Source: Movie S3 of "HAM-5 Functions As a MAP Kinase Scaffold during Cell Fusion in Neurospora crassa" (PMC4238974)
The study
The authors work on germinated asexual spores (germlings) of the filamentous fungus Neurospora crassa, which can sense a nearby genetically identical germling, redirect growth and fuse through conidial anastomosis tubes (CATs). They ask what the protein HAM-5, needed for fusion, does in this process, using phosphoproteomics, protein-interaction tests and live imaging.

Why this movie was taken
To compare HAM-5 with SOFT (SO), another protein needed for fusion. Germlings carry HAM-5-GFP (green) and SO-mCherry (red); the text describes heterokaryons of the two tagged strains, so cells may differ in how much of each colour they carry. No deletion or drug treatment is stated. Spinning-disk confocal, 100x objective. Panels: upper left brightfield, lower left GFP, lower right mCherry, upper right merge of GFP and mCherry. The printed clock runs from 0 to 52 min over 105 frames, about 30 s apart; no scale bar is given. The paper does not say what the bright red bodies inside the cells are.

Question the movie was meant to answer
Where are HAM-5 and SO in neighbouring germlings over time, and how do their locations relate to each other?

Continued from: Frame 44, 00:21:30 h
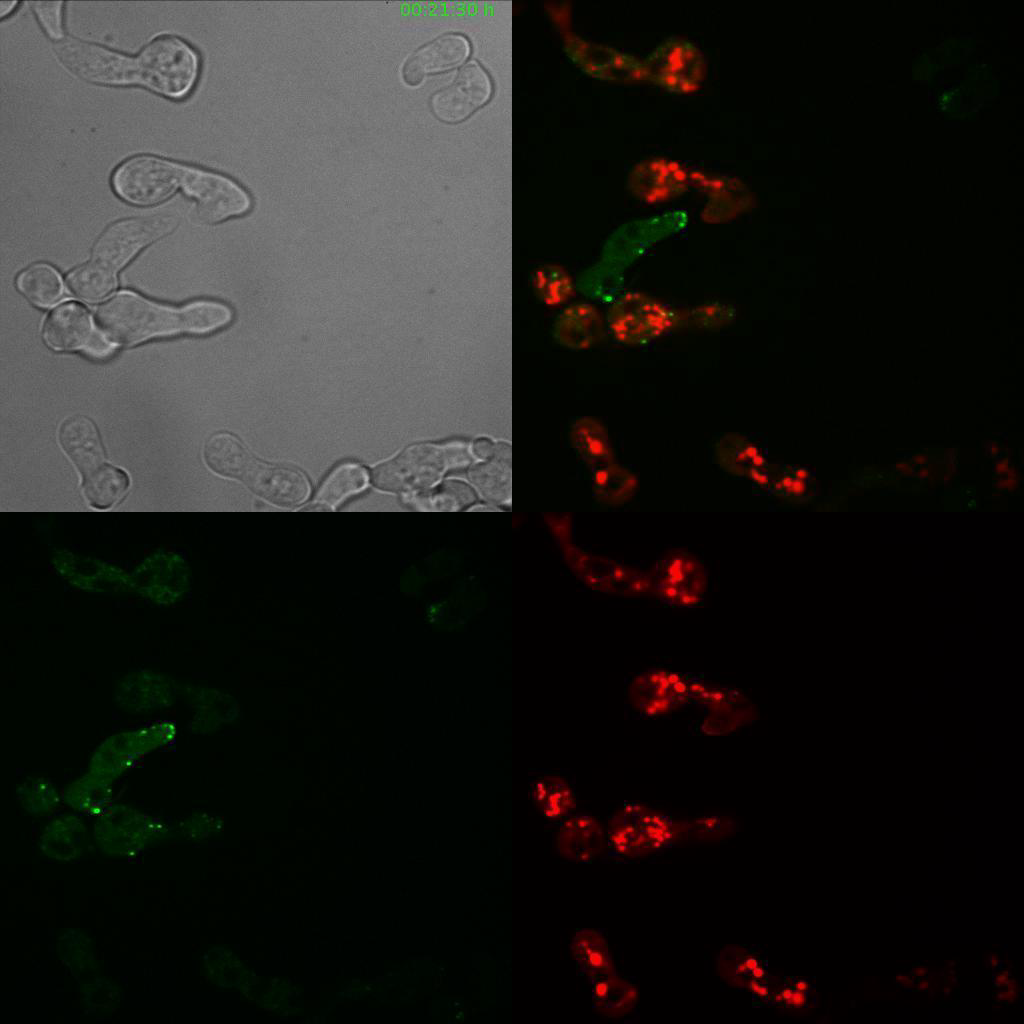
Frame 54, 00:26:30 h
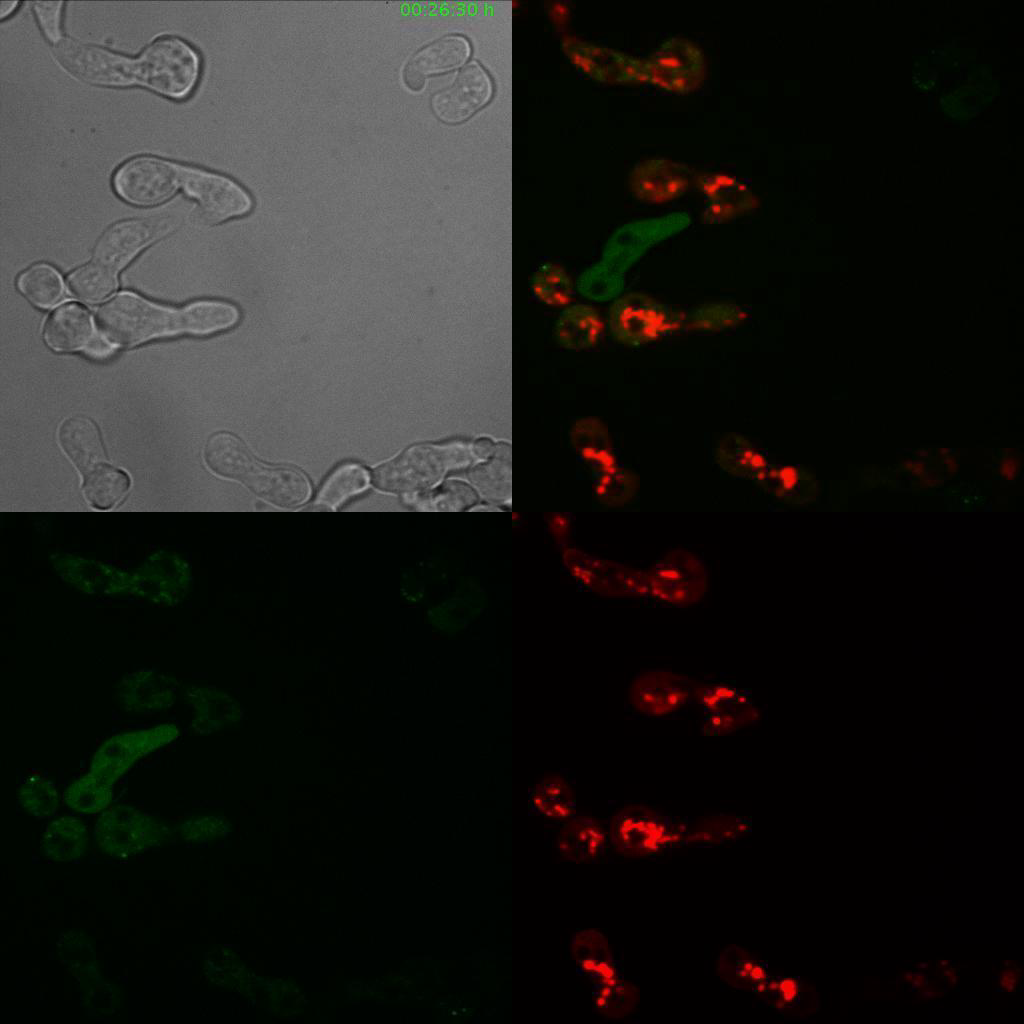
The HAM-5-rich germling has completed its third release, with assembly and dispersal still following nearly the same timetable. HAM-5-GFP apical puncta dwindle from 22:30, leaving one small tip spot and the bright spore-end spot at 24:00; both are essentially gone by 25:00 and the cytoplasm is evenly filled. This on-phase lasted about six minutes, and losses recur every nine to ten. The two ends clear within the same minute, which suggests a cell-wide switch, perhaps MAK-2 pathway feedback.

The bent germling gives up its SO rim on the same schedule. SO-mCherry lines the bulge through about 23:00, weakens by 23:30 and is even by 24:00, as the opposite tip empties. SO has now come and gone together with HAM-5 on the other side of the gap, though mCherry bodies crowd the bulge after 24:30.

In the distant pair, the upper cell's tip gathers a row of HAM-5 puncta from about 24:00 while the lower cell's bright spot fades between 24:30 and 26:30, so the change of turn includes a short overlap. Bodies in the lowest left germling become crossed tubules at 25:30 and round up again, as vacuoles can. The main pair remains unfused.

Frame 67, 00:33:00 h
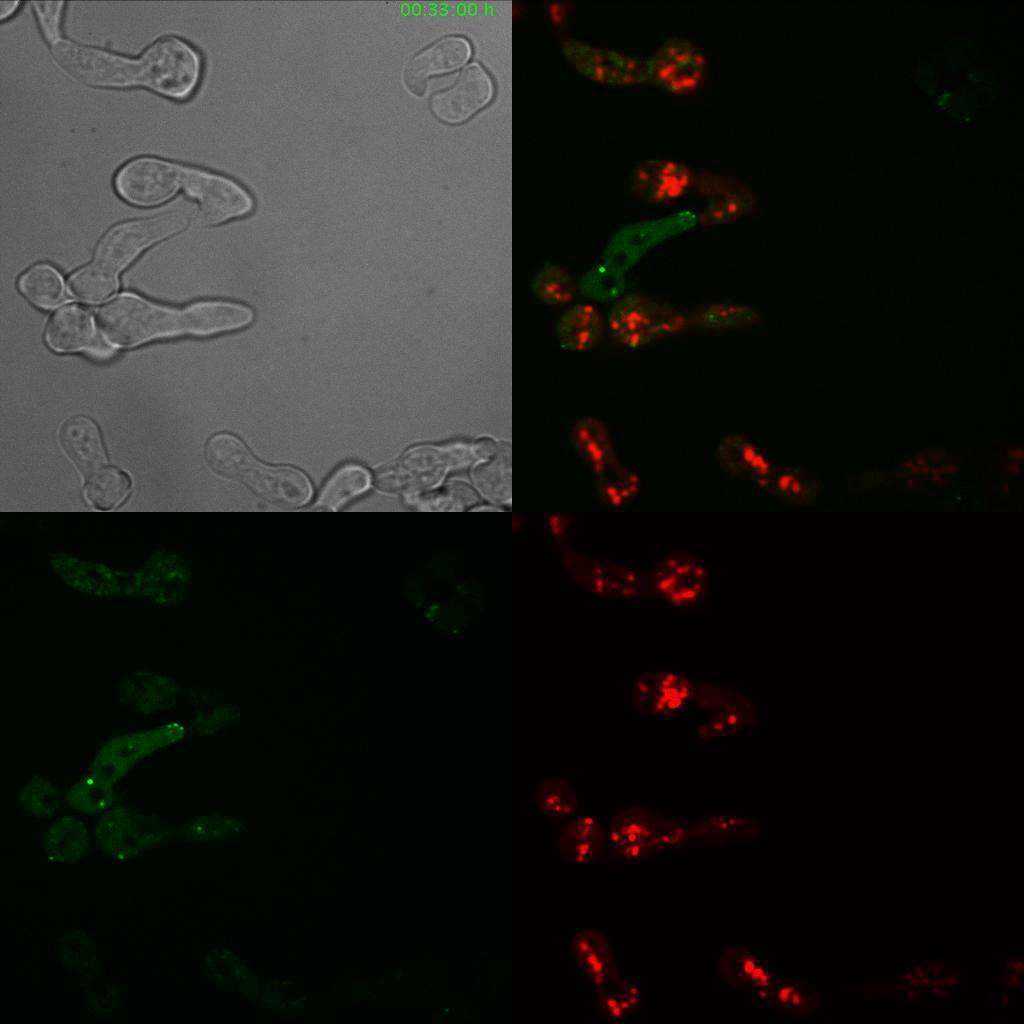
The HAM-5-rich germling has run a fourth recruitment round and is now well into its breakup stage. HAM-5-GFP faintly marks the apex at 27:30, caps it by 28:00 to 28:30 and gathers in puncta along the germ tube by 29:00 to 30:00. From 31:00 the cap fragments; at 33:00 small apical puncta remain, with two strong spots around the neck and spore. Onsets stay about nine minutes apart, and assembly again begins at the tip. The brighter signal at 32:00 affects every cell and the background, so it is not a recruitment peak.

The bent germling recruits SO once more. Its bulge has no rim at 27:30, but from 29:30 to about 32:30 a smooth SO-mCherry rim lines the edge facing the HAM-5 cap. This pairing has now recurred over several rounds, so SO and HAM-5 on opposing tips rise and fall together, as MAK-2-like phasing predicts.

The distant pair repeats its exchange: the upper cell's puncta fade and the lower cell forms a bright HAM-5 cap facing it from about 28:30. The HAM-5-rich tip has grown up to the bulge and almost touches it, supporting partnership. HAM-5-GFP shows no transfer across the junction.

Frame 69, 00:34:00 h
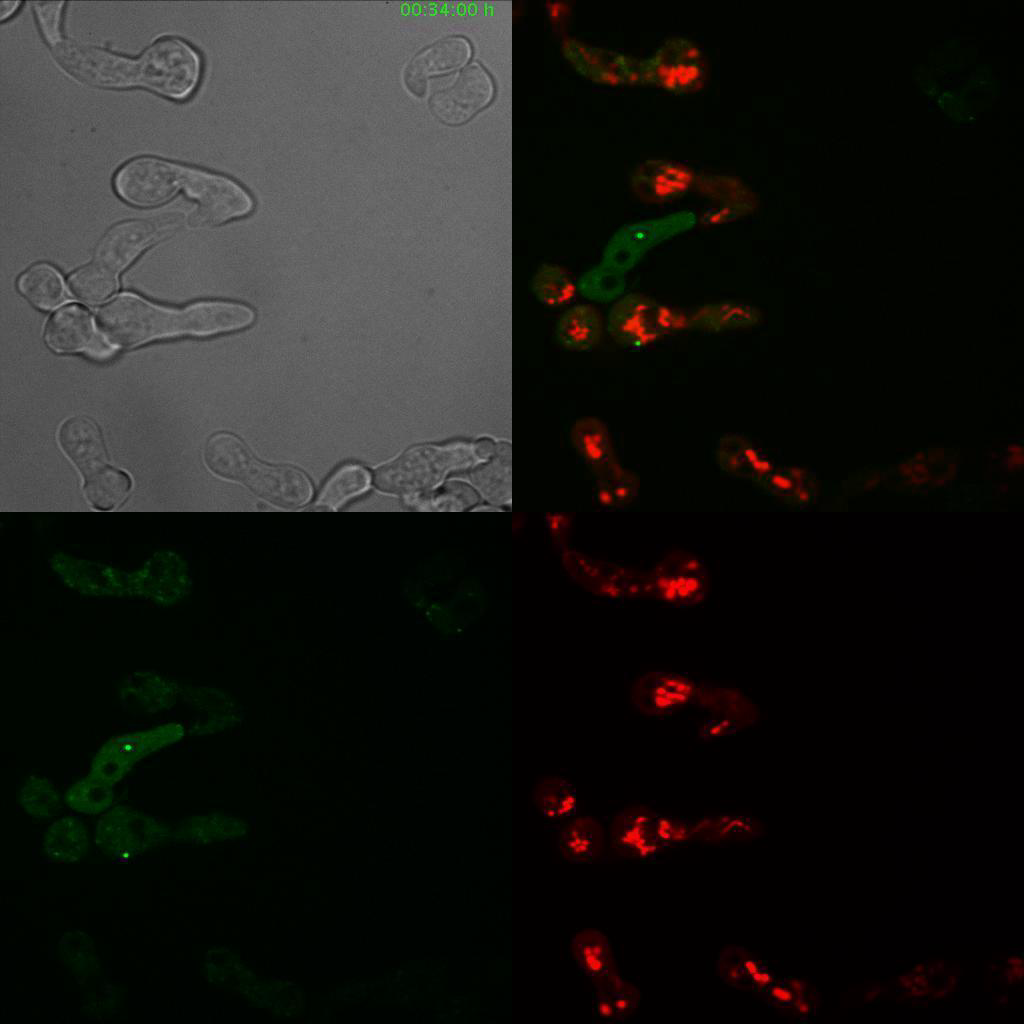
The HAM-5-rich germling is finishing its fourth release, and the tip clears quickly. The apical HAM-5-GFP puncta seen at 33:00 are mostly lost by 33:30 and gone by 34:00, with the cytoplasm evenly filled. The on-phase lasted a little over six minutes, and this loss comes about nine minutes after the last, so the rhythm persists even with the partners touching or almost touching. One bright HAM-5 body stands in the mid germ tube, where no such spot stood at 33:00. Being seen in a single frame, it could be a late assembly, a moving remnant or one passing through the focal plane.

The large germling below also loses its germ tube puncta but keeps one strong spot on its spore's underside. The distant lower cell's puncta weaken.

In the bent germling, a rod-like mCherry body reaches toward the contact site, favouring a vacuole, and it hides the bulge edge just as the opposite HAM-5 leaves, so the moment of SO release cannot be timed in this round. HAM-5-GFP still stops at the contact, so cytoplasmic fusion is not evident.

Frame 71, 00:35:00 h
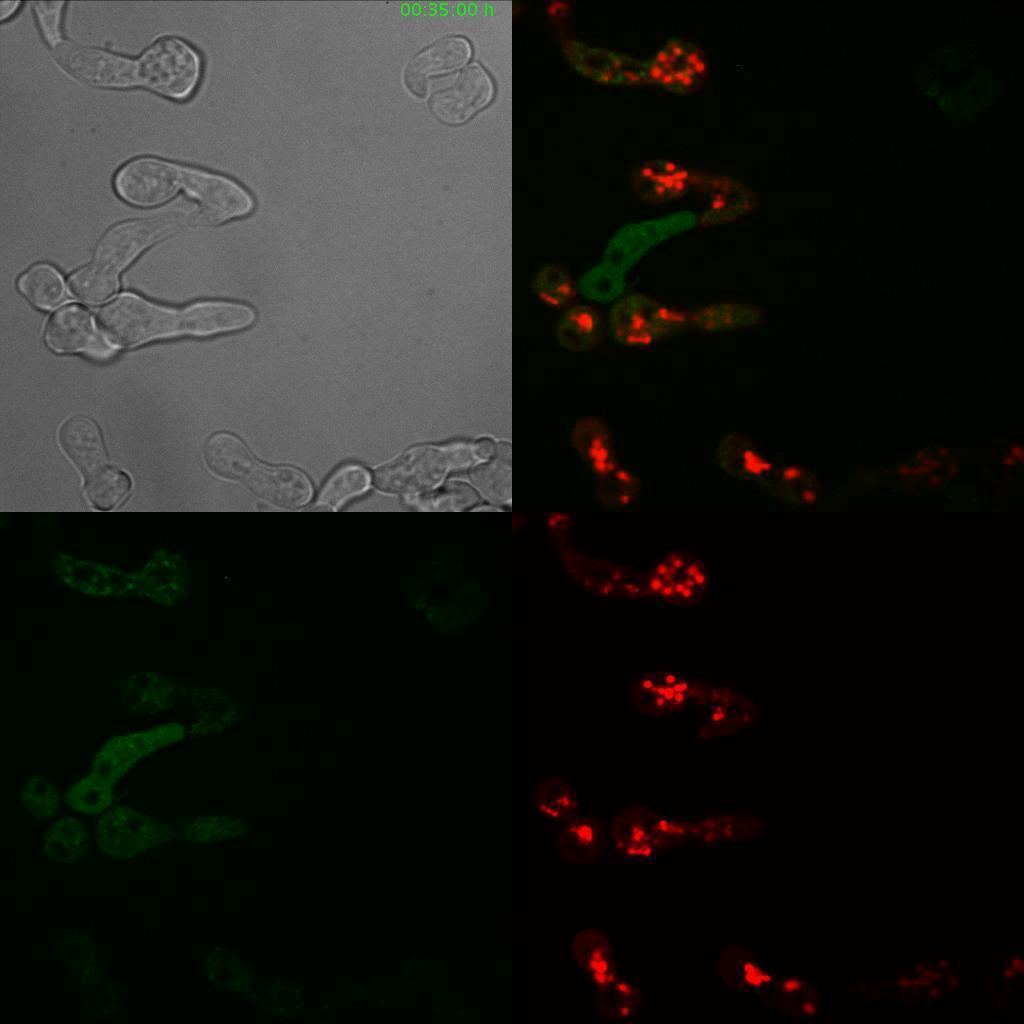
The HAM-5-rich germling is now fully in its off-phase. The bright HAM-5-GFP body in its mid germ tube is gone by 34:30, as is the spot under the large germling's spore, and neither returns by 35:00. The cytoplasm is evenly filled around dark organelles, with no cap at the contact. The distant lower cell's puncta are also nearly lost, while its partner has not yet clearly recruited HAM-5.

The uppermost germling's mCherry clump separates into about ten round bodies as its spore becomes filled with rounded compartments in brightfield, the best support yet that these bodies are vacuoles. In related work, mCherry-tagged HAM-5 was sent to vacuoles for degradation (PMC4239118), so stable mCherry from SO could collect there too.

In the bent germling, the mCherry rod has left the bulge, leaving mostly weak, diffuse SO there without a definite rim, as in earlier intervals when the opposite tip lacked HAM-5. HAM-5-GFP still stops at the contact, so cytoplasmic mixing is not evident.

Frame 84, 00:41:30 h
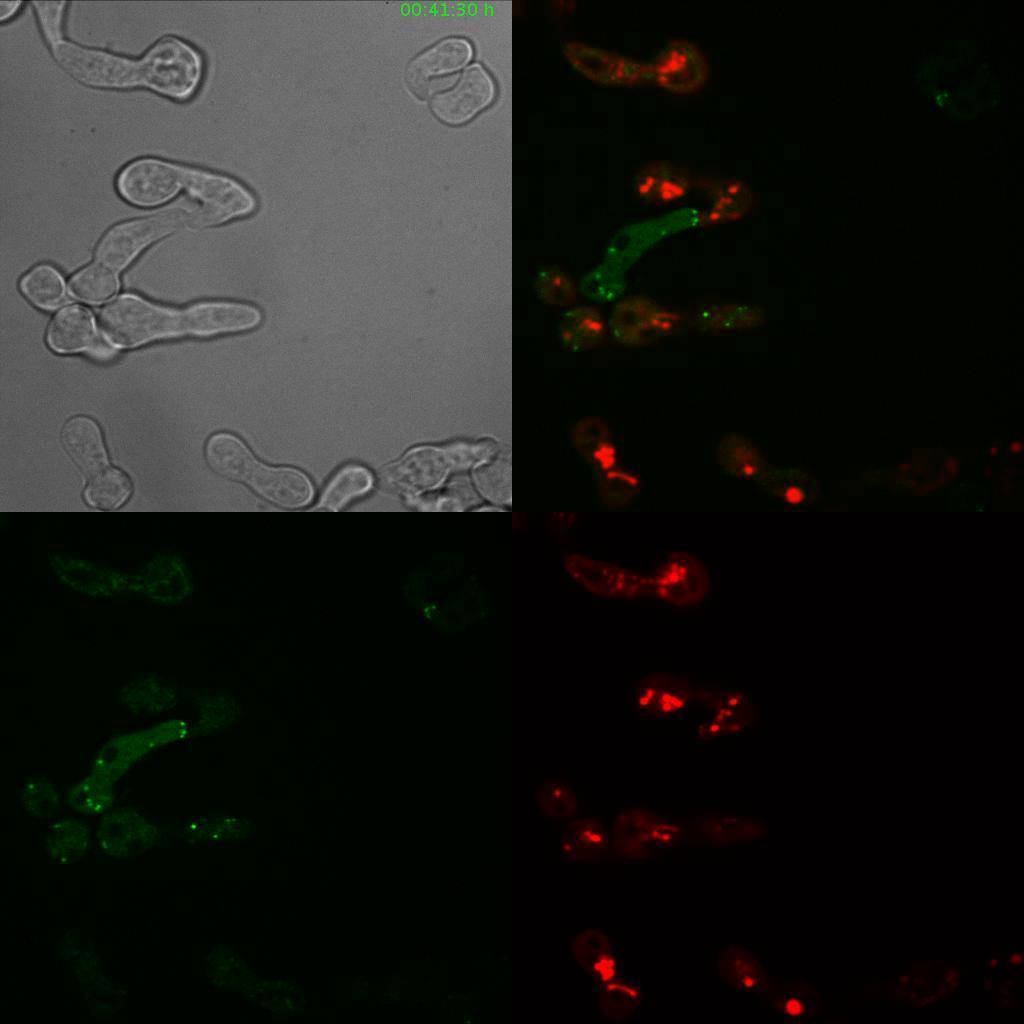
The HAM-5-rich germling has run most of a fifth recruitment round, so contact with its neighbour has not stopped the oscillator. HAM-5-GFP is still dispersed at 36:00, faintly marks the apex by 37:00 and forms a bright cap by 38:00, about nine minutes after the previous onset. Flank and spore-end puncta follow by 38:30 to 39:30. The cap then fragments, leaving a few spots at the contact by 41:30.

The large germling below and the small round spores also gain HAM-5 puncta around 38:00 to 40:30, so cells in this cluster are roughly in step, perhaps through a shared cue. In the distant pair, whose ends have now met, a few weak HAM-5 puncta appear in the upper cell at about 35:30 to 38:00, and then a bright crescent forms at the lower cell's side of the junction. This fits continued alternation, with a dimmer upper turn.

In the bent germling, vacuole-like mCherry bodies become branched tubules at 37:00 and crowd the bulge through 41:30, so an SO rim cannot be judged in this round. HAM-5-GFP still does not cross, giving no evidence of cytoplasmic fusion.

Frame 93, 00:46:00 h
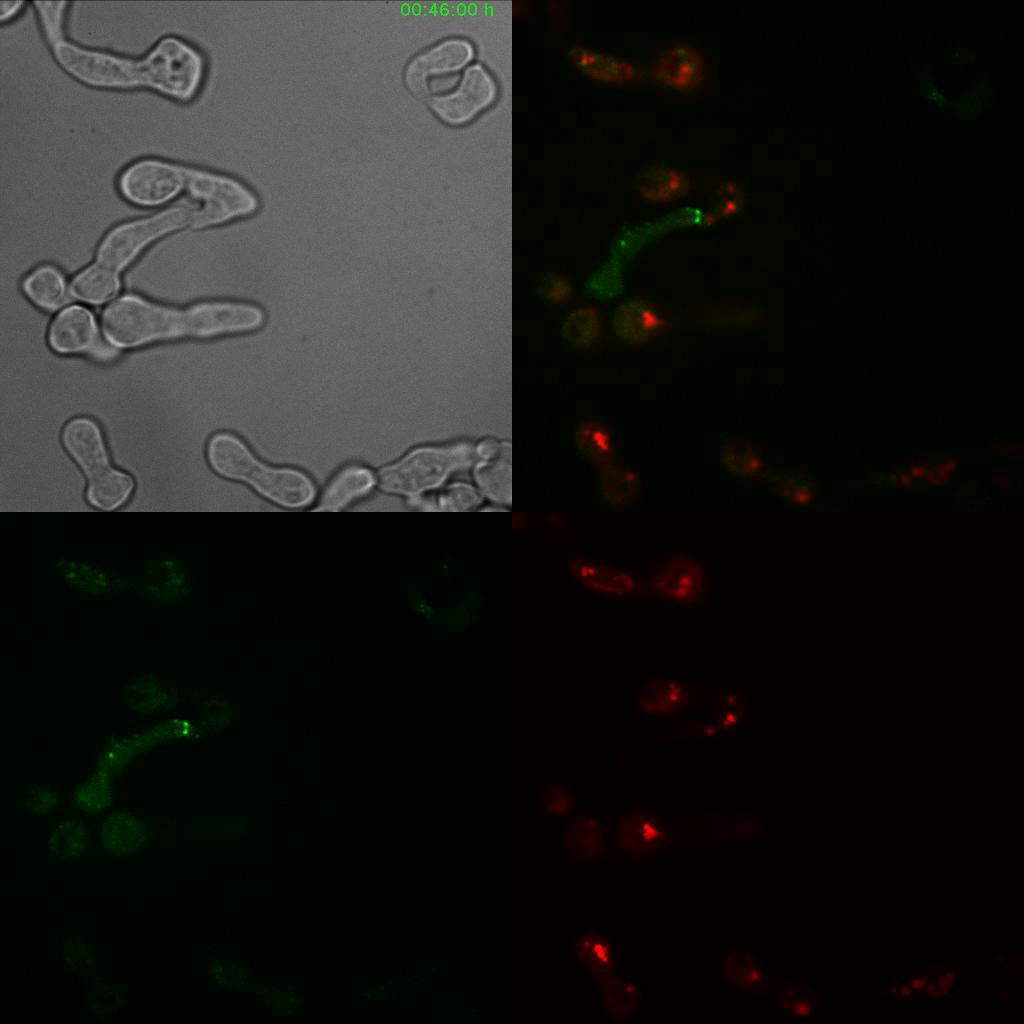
The HAM-5-rich germling has completed its fifth release, entered a sixth round and begun to share cytoplasm with the bent germling. HAM-5-GFP leaves the contact and spore end by about 43 min, stays dispersed for around two minutes, then marks the contact again at 45:00 and forms a bar there by 45:30. This onset follows the last by about eight minutes, slightly sooner than before.

At 45:00 faint, smooth mCherry rises in the HAM-5-rich tube, roughly doubling by 45:30 and reaching its spore. The tube carried brighter HAM-5-GFP through earlier rounds without any such signal, so bleed-through cannot explain it, and SO-mCherry is probably entering through a fusion pore that opened near 45 min. The new HAM-5 bar therefore assembles as the cells join.

The large germling below and the small spores lose their puncta later and have not visibly re-formed them. In the distant pair, the upper cell gains puncta along its side from about 43:00, another turn. Outlines thicken and every cell dims at 46:00 as the focal plane drifts, so no change in cell volume or HAM-5 amount should be read from that moment.

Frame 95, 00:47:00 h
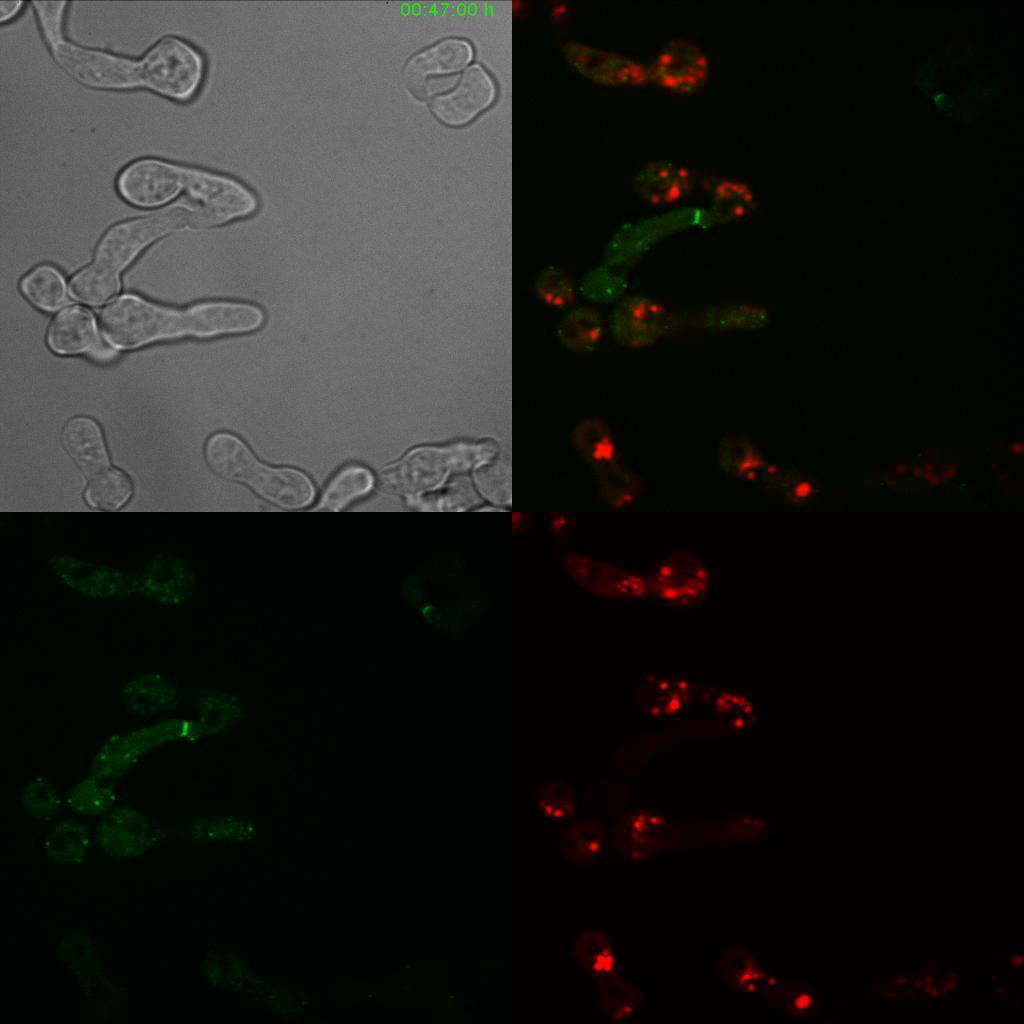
The HAM-5-rich germling is building up its sixth recruitment round while its cytoplasm mixes with its partner's. HAM-5-GFP forms a bright bar across the contact at 46:30 to 47:00, and puncta multiply along the flanks and spore end.

The smooth mCherry along the HAM-5-rich tube is now clear and extends into its spore. At the same time the tube's diffuse HAM-5-GFP is lower than before 45 min, while the bent germling's has begun to rise and the neighbouring cells' diffuse signal stays about level. Some of the drop is HAM-5 gathering into puncta, but exchange in both directions fits an open pore better than bleed-through does. The bar at the contact shows that HAM-5 can still assemble there after mixing has started.

The large germling below regains puncta in its germ tube by 46:30 and the small spores by 47:00, so the cluster's loose synchrony persists. In the distant pair, HAM-5 sharpens into a crescent where the ends meet, probably in the lower cell. Focus recovers across the field. The bent germling's vacuole-like bodies are numerous and round, with no SO cap resolved.

